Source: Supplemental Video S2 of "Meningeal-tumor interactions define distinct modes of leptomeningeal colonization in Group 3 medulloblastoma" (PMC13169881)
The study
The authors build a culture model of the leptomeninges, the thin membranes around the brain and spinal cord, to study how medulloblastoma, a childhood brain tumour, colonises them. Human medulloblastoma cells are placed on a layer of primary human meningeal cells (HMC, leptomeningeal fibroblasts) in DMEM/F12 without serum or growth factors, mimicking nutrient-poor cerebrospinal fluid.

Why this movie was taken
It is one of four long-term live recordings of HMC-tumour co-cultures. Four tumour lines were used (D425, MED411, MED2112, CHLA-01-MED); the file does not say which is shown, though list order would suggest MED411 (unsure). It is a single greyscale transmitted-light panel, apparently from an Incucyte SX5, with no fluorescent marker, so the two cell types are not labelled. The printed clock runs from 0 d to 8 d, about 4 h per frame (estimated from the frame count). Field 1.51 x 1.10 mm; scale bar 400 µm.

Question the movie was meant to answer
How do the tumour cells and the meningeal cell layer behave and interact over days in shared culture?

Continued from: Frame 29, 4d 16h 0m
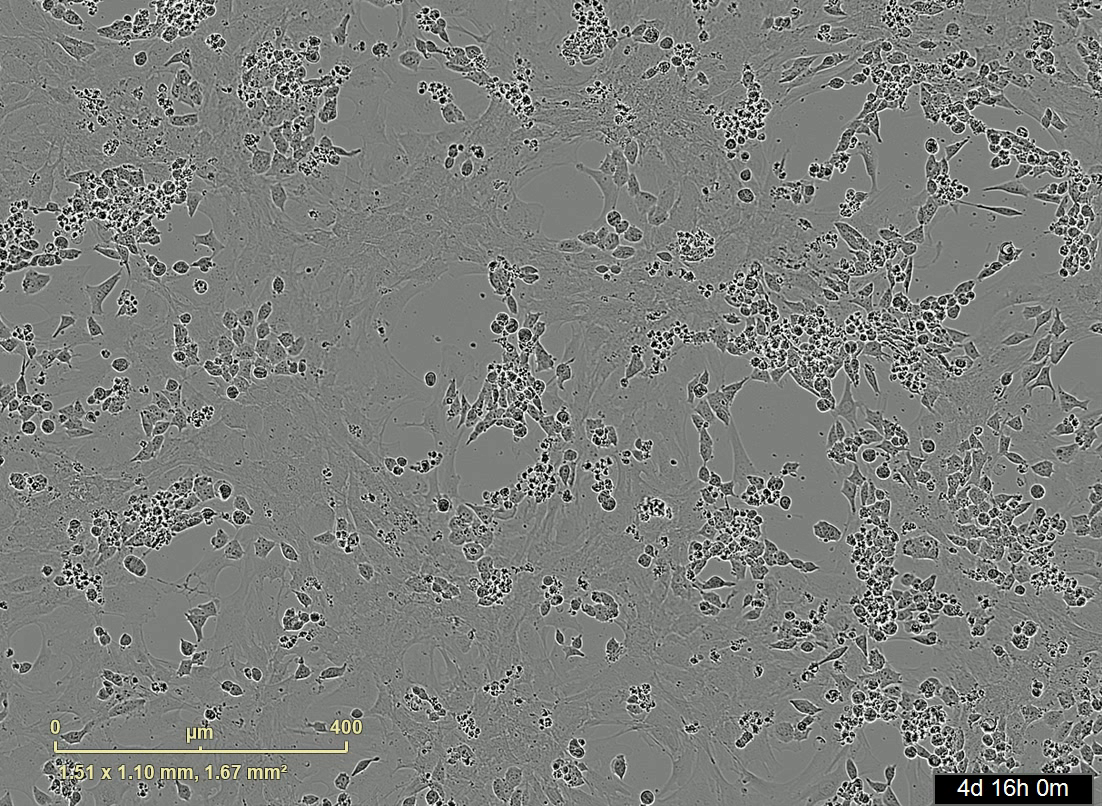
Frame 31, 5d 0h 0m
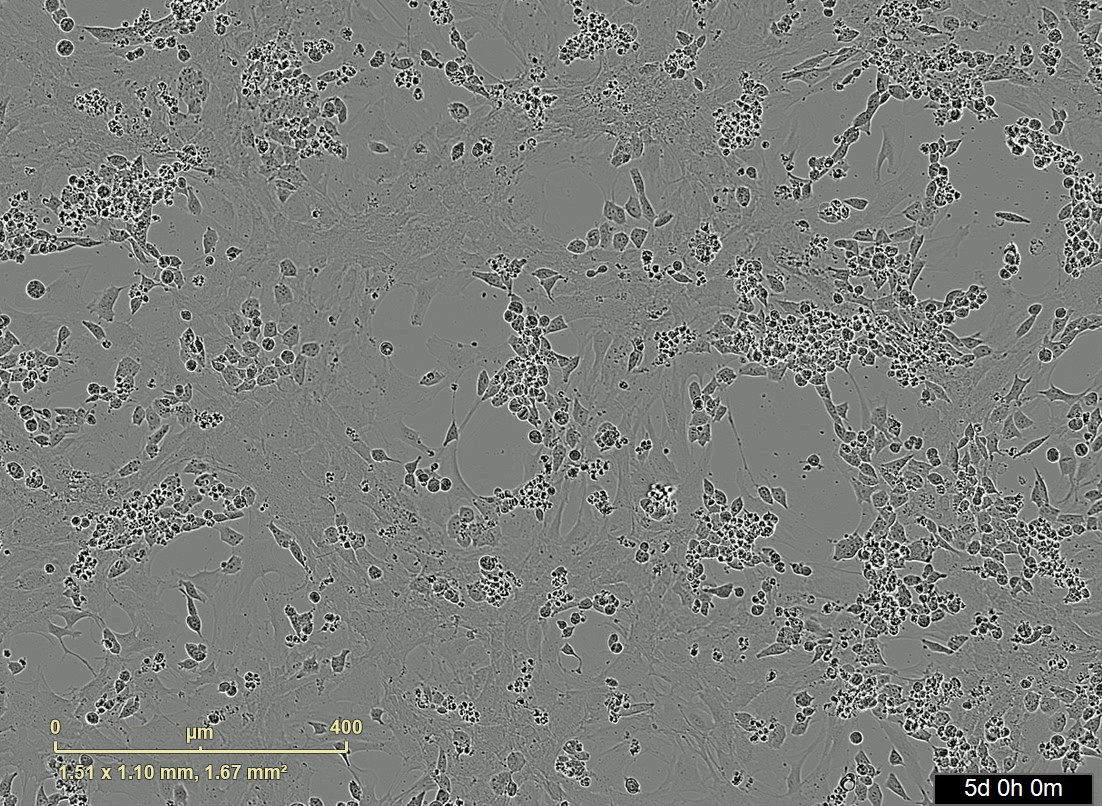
The gap below the right-central island is opening as tumour cells re-tether the island to the patch beneath it. The area clear of compact cells there grows by roughly 40% over 8 h, so cells are being drawn to the margins. On one side tapered cells extend from the island's lower edge within 4 h and form a continuous file into the patch by 5d 0h, consistent with crawling and renewed cell-cell adhesion. On the other side a pale, stretched cell, probably a fibroblast, narrows from a broad band to a thread with a small swelling. It is probably losing spread adhesions while still anchored at both ends.

The broken upper cord does not recover: the detached fragment rounds up, so the earlier closing of its ends was transient. Its largest cell carries a bright, crescent-shaped inclusion, perhaps a vacuole or another cell inside it. The upper-right cluster, by contrast, regains a smooth file of spindle cells.

At the far right, a large round cell with a dark central bar fits metaphase, suggesting division continues. Knobbly cores persist, and one small cluster left of the gap becomes strikingly refractile, perhaps dying or lifting off. The fibroblast layer otherwise stays spread; compact-cell area is level over this interval.

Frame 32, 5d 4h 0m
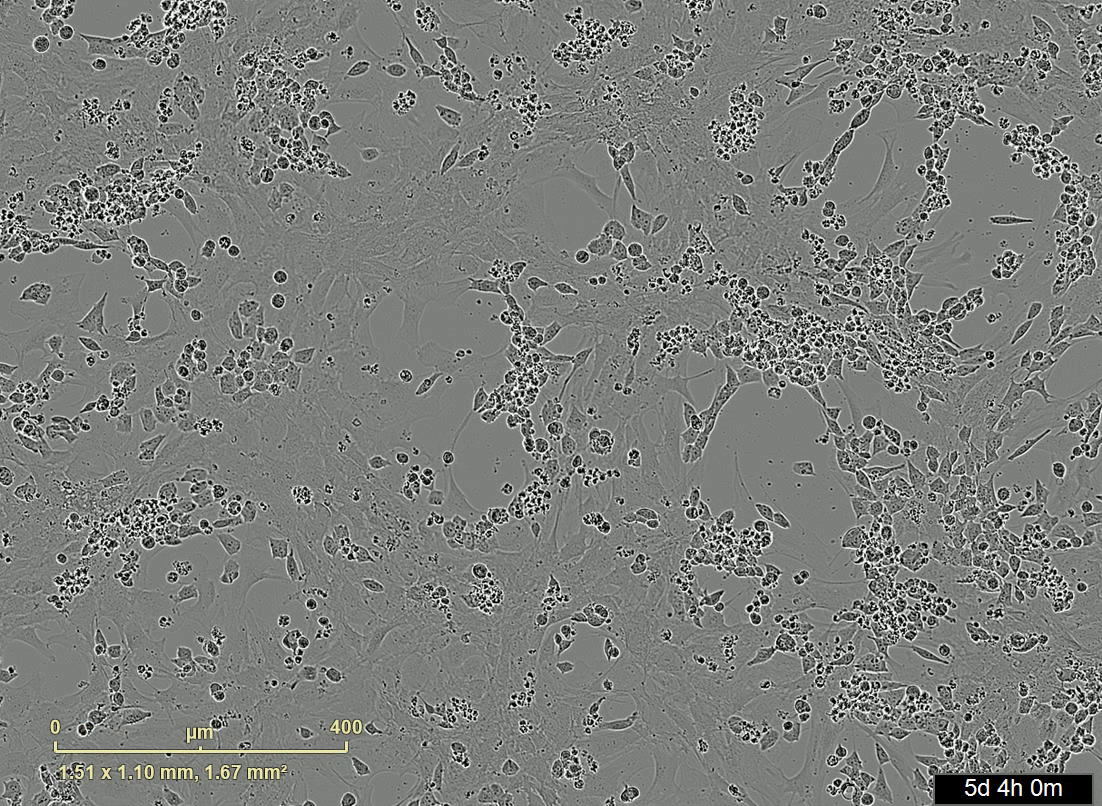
The tumour cells strengthen their hold along the gap below the right-central island. On its left side, a loose group of rounded and angular cells becomes a smooth, tapered file joining the island's lower edge, while the opposite file stays connected. The gap is now arched between these two strands, as expected if actomyosin pulls cohesive cells taut between anchored ends, though crawling along the rim would also contribute.

The pale thread across the gap has lost its upper attachment. Only a shorter, free-ended strand remains beside two spindle cells, so tension probably outlasted adhesion at that end. Nearby, a flat, probable fibroblast is now angular with a long process, suggesting local retraction, whereas one in the upper-right gap looks broader.

The strikingly refractile cluster left of the gap is gone. The plate was probably handled just before this frame, since loose aggregates are rearranged wholesale in one sister culture and the field jumps in all four, so the cluster was most likely a weakly attached clump shaken free. In the gap, an angular cell now lies where a knobbly clump was, perhaps that clump re-spreading, so knobbly shape alone does not prove death. The island's core remains knobbly, and net growth is unclear.

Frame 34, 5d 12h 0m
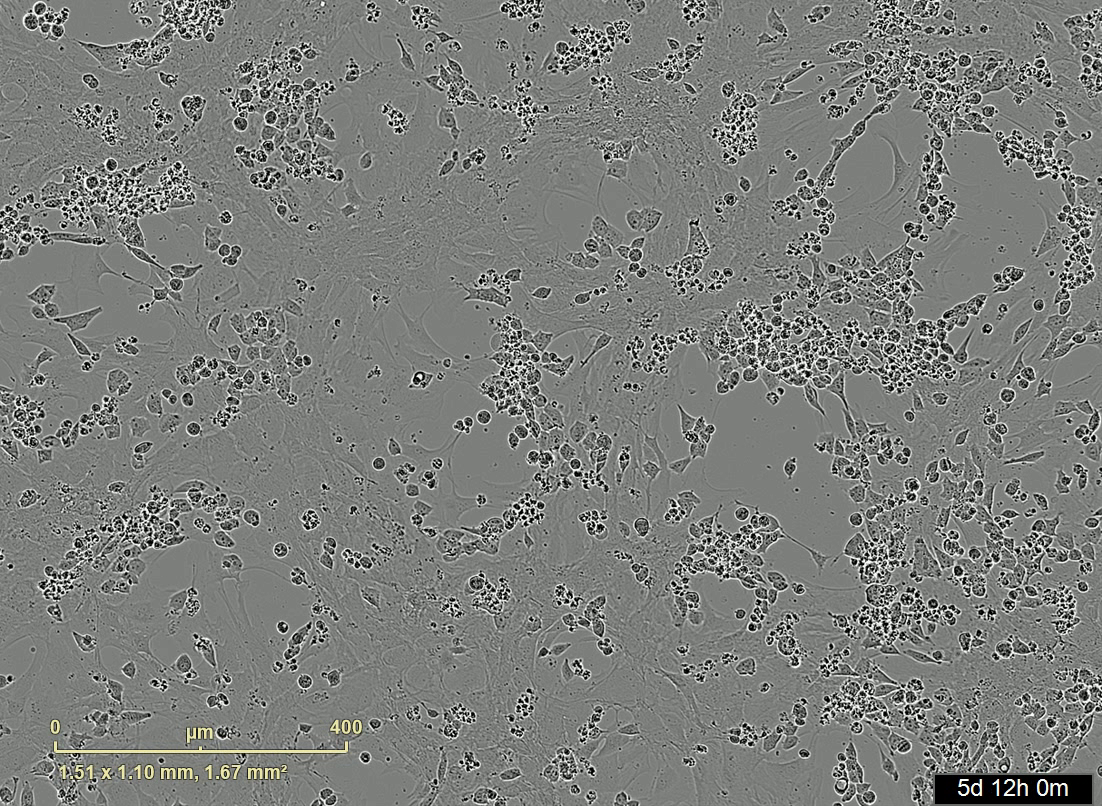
The tumour cells lose one tether to the right-central island and build a new link elsewhere, so these strands form and fail within hours. The left file, smooth at 5d 4h, shortens by 5d 8h with rounded cells at its lower end. By 5d 12h it has left the island as a small angular cluster, fitting contraction that outpulled cell-cell adhesion. The right link thins to a few spindle cells but persists. From the cluster below the gap, a long, thin process ending in an angular cell now reaches toward the opposite patch, probably a migrating cell still tethered behind.

The fibroblast in the upper-right gap narrows to a smooth crescent, reversing its broadening and suggesting retraction between anchored ends.

The island packs more tightly, and rounded cells become commoner in the patch below; mitosis, detachment and early death remain possible. The angular cell within the gap shrinks again, so its apparent re-spreading was not sustained. Net growth remains unclear.

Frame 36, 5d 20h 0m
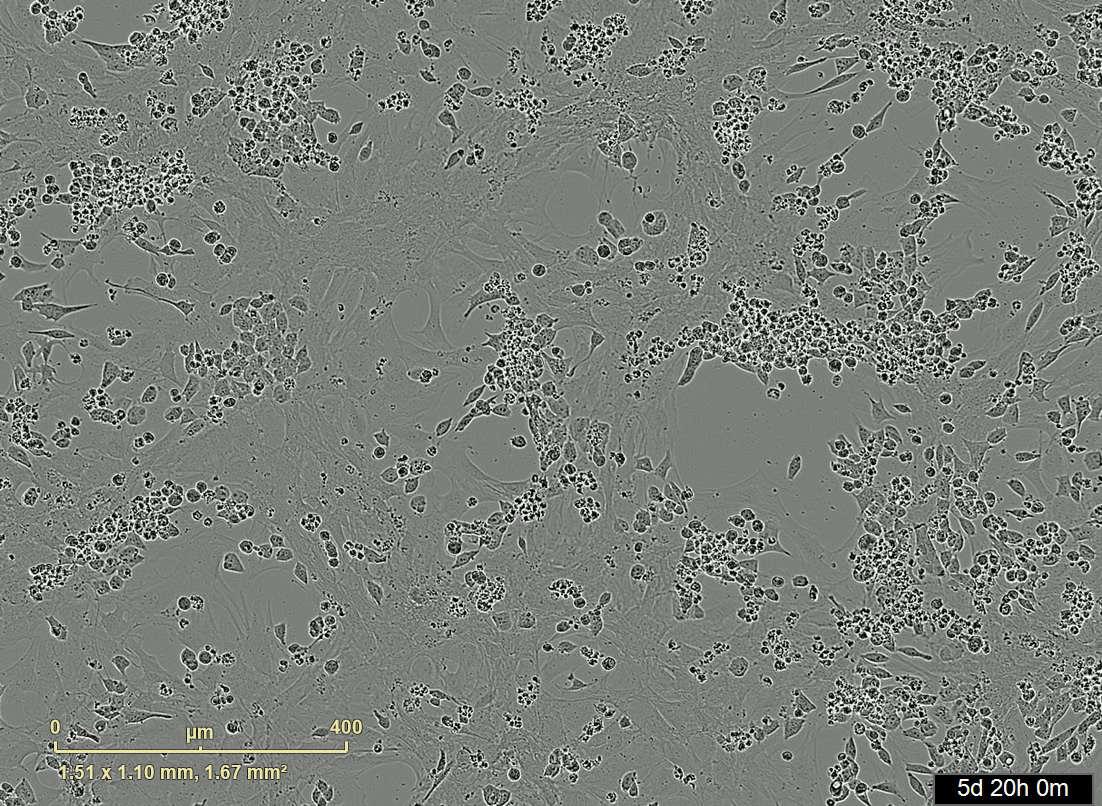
The tumour cells lose both tethers around the gap below the right-central island. By 5d 16h the right link is down to one spindle cell, still rooted in the patch below but free of the island, while on the left a new file reaches down from the island. By 5d 20h that file has shrunk to one elongated cell on the island's lower edge, leaving the gap wider. Contraction outpulling adhesion again fits, although death of a linking cell could also cut a strand. The smooth upper-right file likewise separates into individual spindles.

At the gap's lower edge, a thin process gives way to a broad, faint lamella that spreads into the opening by 5d 20h. This looks fibroblast-like, so the earlier reading of that process as a migrating tumour cell is less secure; if so, the fibroblasts can still re-spread after days without serum.

The island keeps its compact, knobbly core. Near the upper-central opening, an unusually large round cell contains a rounded inclusion, perhaps a vacuole or engulfed cell. Net growth remains unclear.

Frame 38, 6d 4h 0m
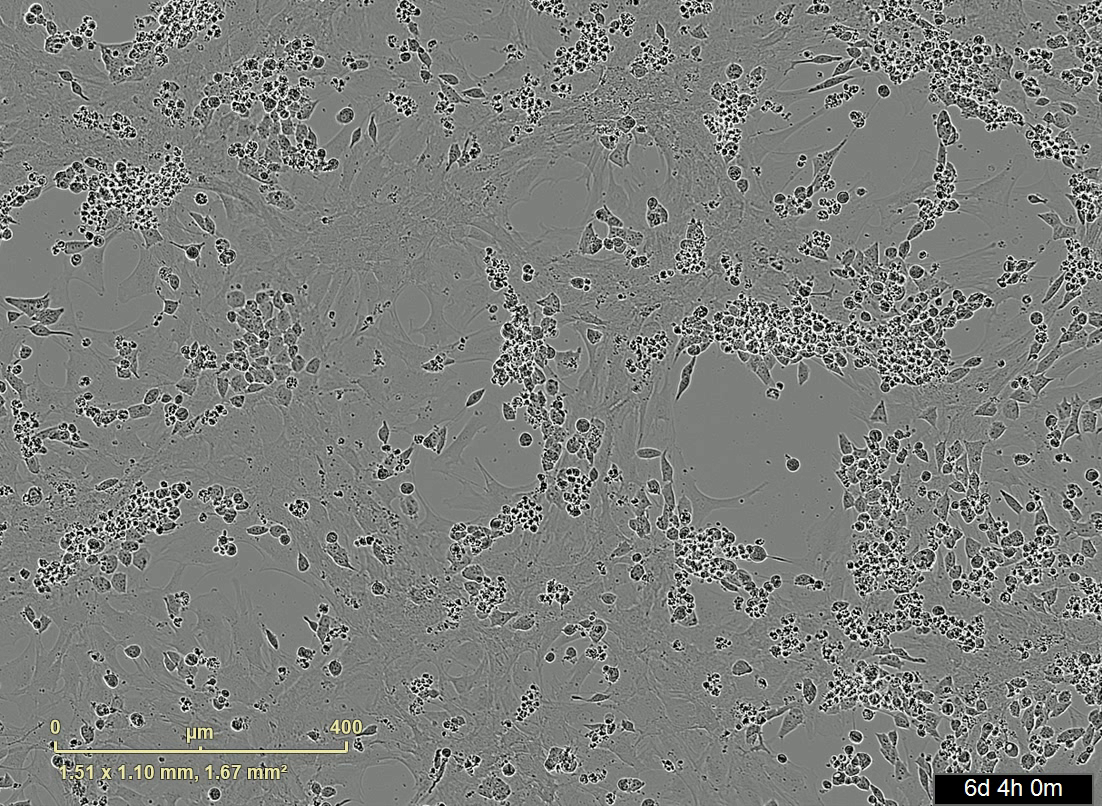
The tumour cells are shifting toward compact, knobbly masses, and their expansion has stalled: compact-cell area stays near 39% from 5d 20h to 6d 4h. In the patch below the right-central island, a block of small, refractile bodies already present at its lower end becomes denser and more uniform, while intact angular cells on its gap side grow fewer; the island's right end becomes similarly granular. Continuing apoptosis offsetting division is the likeliest reading, though tightly packed or blebbing live cells could contribute. Angular cells persist at both margins, but no lasting tether re-forms across the gap.

Beside the central gap, the band draws into a narrow column, and upper-right cells gather into a tighter file, fitting contraction and cell-cell adhesion.

At the gap's lower edge, the fibroblast-like lamella thins into a concave, branched shape with long processes, so its re-spreading was brief. The lone cell in the gap goes from spindle to angular to round with a small bleb: detachment, early death or mitotic rounding remain possible. In the large cell near the upper-central opening, the dark inclusion moves to the edge by 6d 0h and now sits outside as a small round body, so it was probably a cell lying on or leaving its neighbour, not one being digested.

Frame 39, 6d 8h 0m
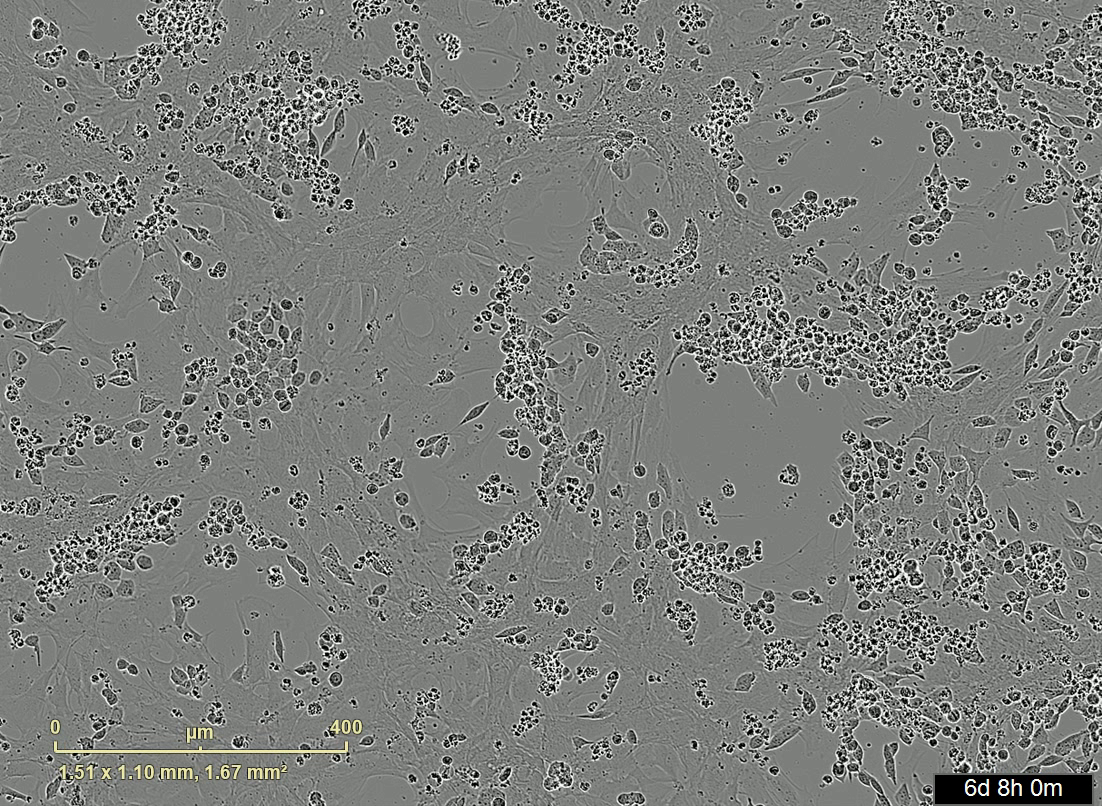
Loosely held tumour clumps are being shaken apart, and single cells in the gap below the right-central island are breaking down. The knobbly island at upper left loses a chunk from its middle within 4 h, while the neighbouring patch above it thickens in the same step. All four sister cultures jump in position at this frame, so the plate was probably moved and weakly attached bodies were probably shifted from one group to another. The loss therefore shows poor anchorage of those cells, not necessarily a wave of death.

The lone round cell with a bleb is now a many-lobed, knobbly clump, which favours apoptosis over mitotic rounding. At the gap's lower left, the concave fibroblast-like lamella is no longer visible; knobbly bodies and a thin thread lie there. It may have retracted, detached or died, and the bodies could be tumour debris. A second, very faint lamella still lines the lower rim farther along, so the layer there is not gone.

The upper-right column has split into rounded clumps. Around the upper-central opening, angular tumour cells join into a curved band with a knobbly right arm, so cohesion persists locally. Two large, adjoining round cells in the lower patch could be daughters.

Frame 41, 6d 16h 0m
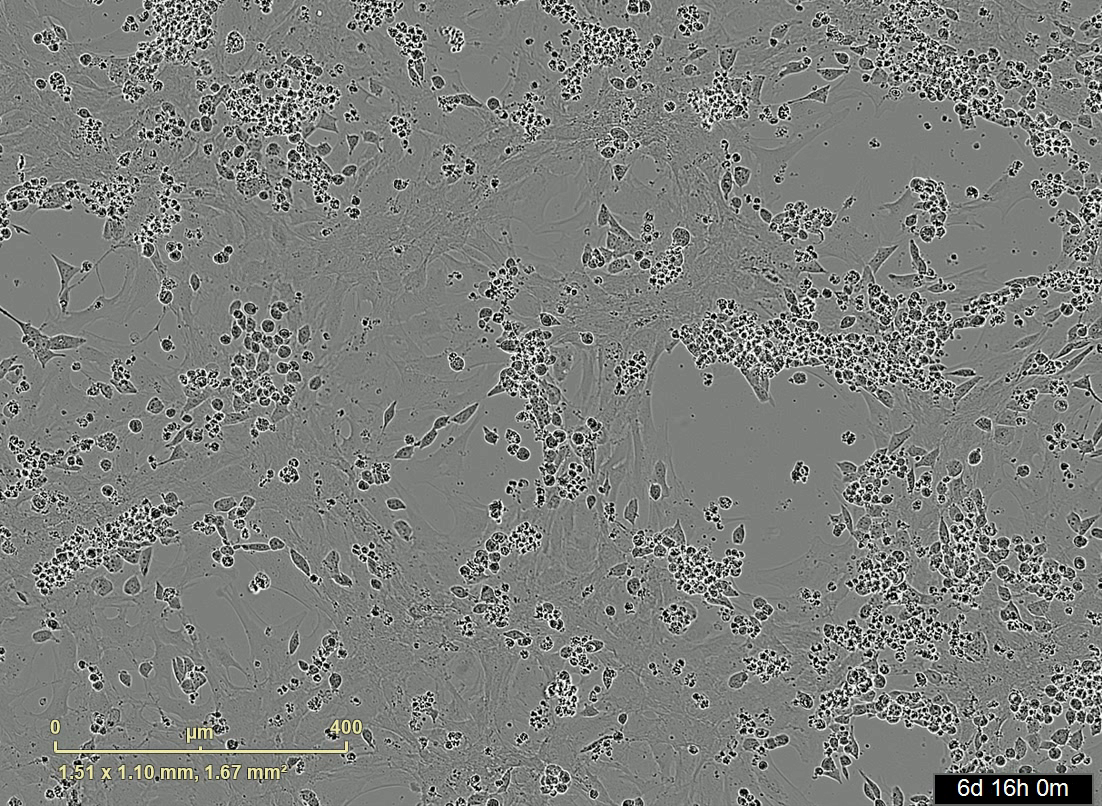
The tumour cells keep remaking cohesive groups, but more of them are knobbly than settle as intact cells. In the upper-right gap, the strand narrows at a neck by 6d 12h, then draws into one compact, curved clump by 6d 16h, as actomyosin contraction of adherent cells would do. Flat, angular, probable fibroblasts reach out around it, so some fibroblasts still hold spread adhesions there. The curved band by the upper-central opening keeps its two characters, knobbly on the right and angular on the left; between them the large cell that had carried an inclusion fragments into a few ringed, rounded bodies, probably apoptotic. Left of the central column, four spindle cells line up end to end, so living cells still crawl and link.

The right-central island becomes more uniformly granular, consistent with continuing apoptosis. The upper-left island stays split into two smaller knobbly groups and does not regain its lost chunk, while the patch above it stays dense. The lone clump in the lower gap briefly looks squarer before becoming lobed again, which leaves its death likely but unproven. Compact-cell area slips slightly, so there is no net growth here.

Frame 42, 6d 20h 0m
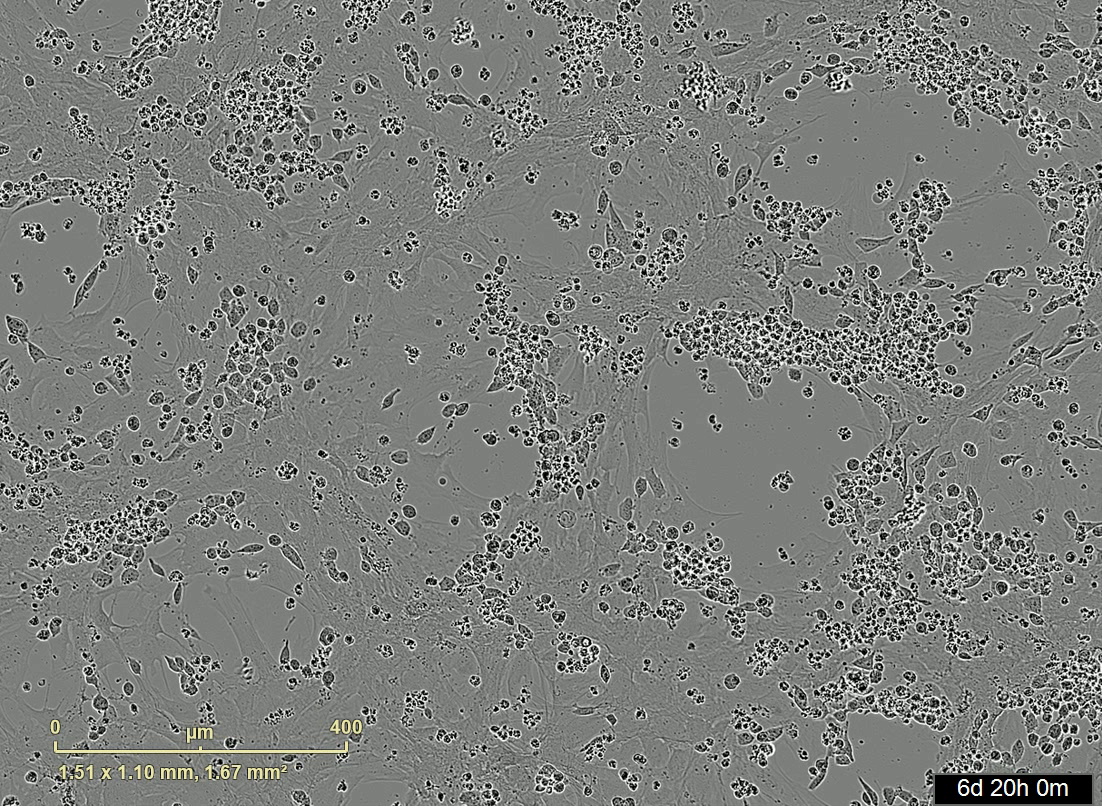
The tumour cells lose some extended contacts as rounded and fragmented bodies become more common on open ground, while fibroblasts still protrude. Left of the central column, the end-to-end spindle file has broken into a close pair of rounded cells and scattered singles, so that link lasted only hours. In the left-edge opening, long-process cells have shortened or gone, and separate knobbly clumps now lie there; small round and lobed bodies also appear in the gap below the right-central island. Compact material increases in all four sister cultures in this same step, so handling of the plate probably scattered loose cells and fragments. The rise here, from about 40% to 43% of the field, should not be read as growth. The lone clump in the gap stays lobed, further favouring death.

On that gap's left side, where the concave lamella had vanished, a faint spread cell again sends a thin, curved process onto bare plastic. Either that fibroblast survived and re-extended or a neighbour took its place; both need actin-driven protrusion and some adhesion. The upper-right clump remains compact beside spread, branched fibroblasts. The large island keeps its granular core; rounded cells may include mitoses.

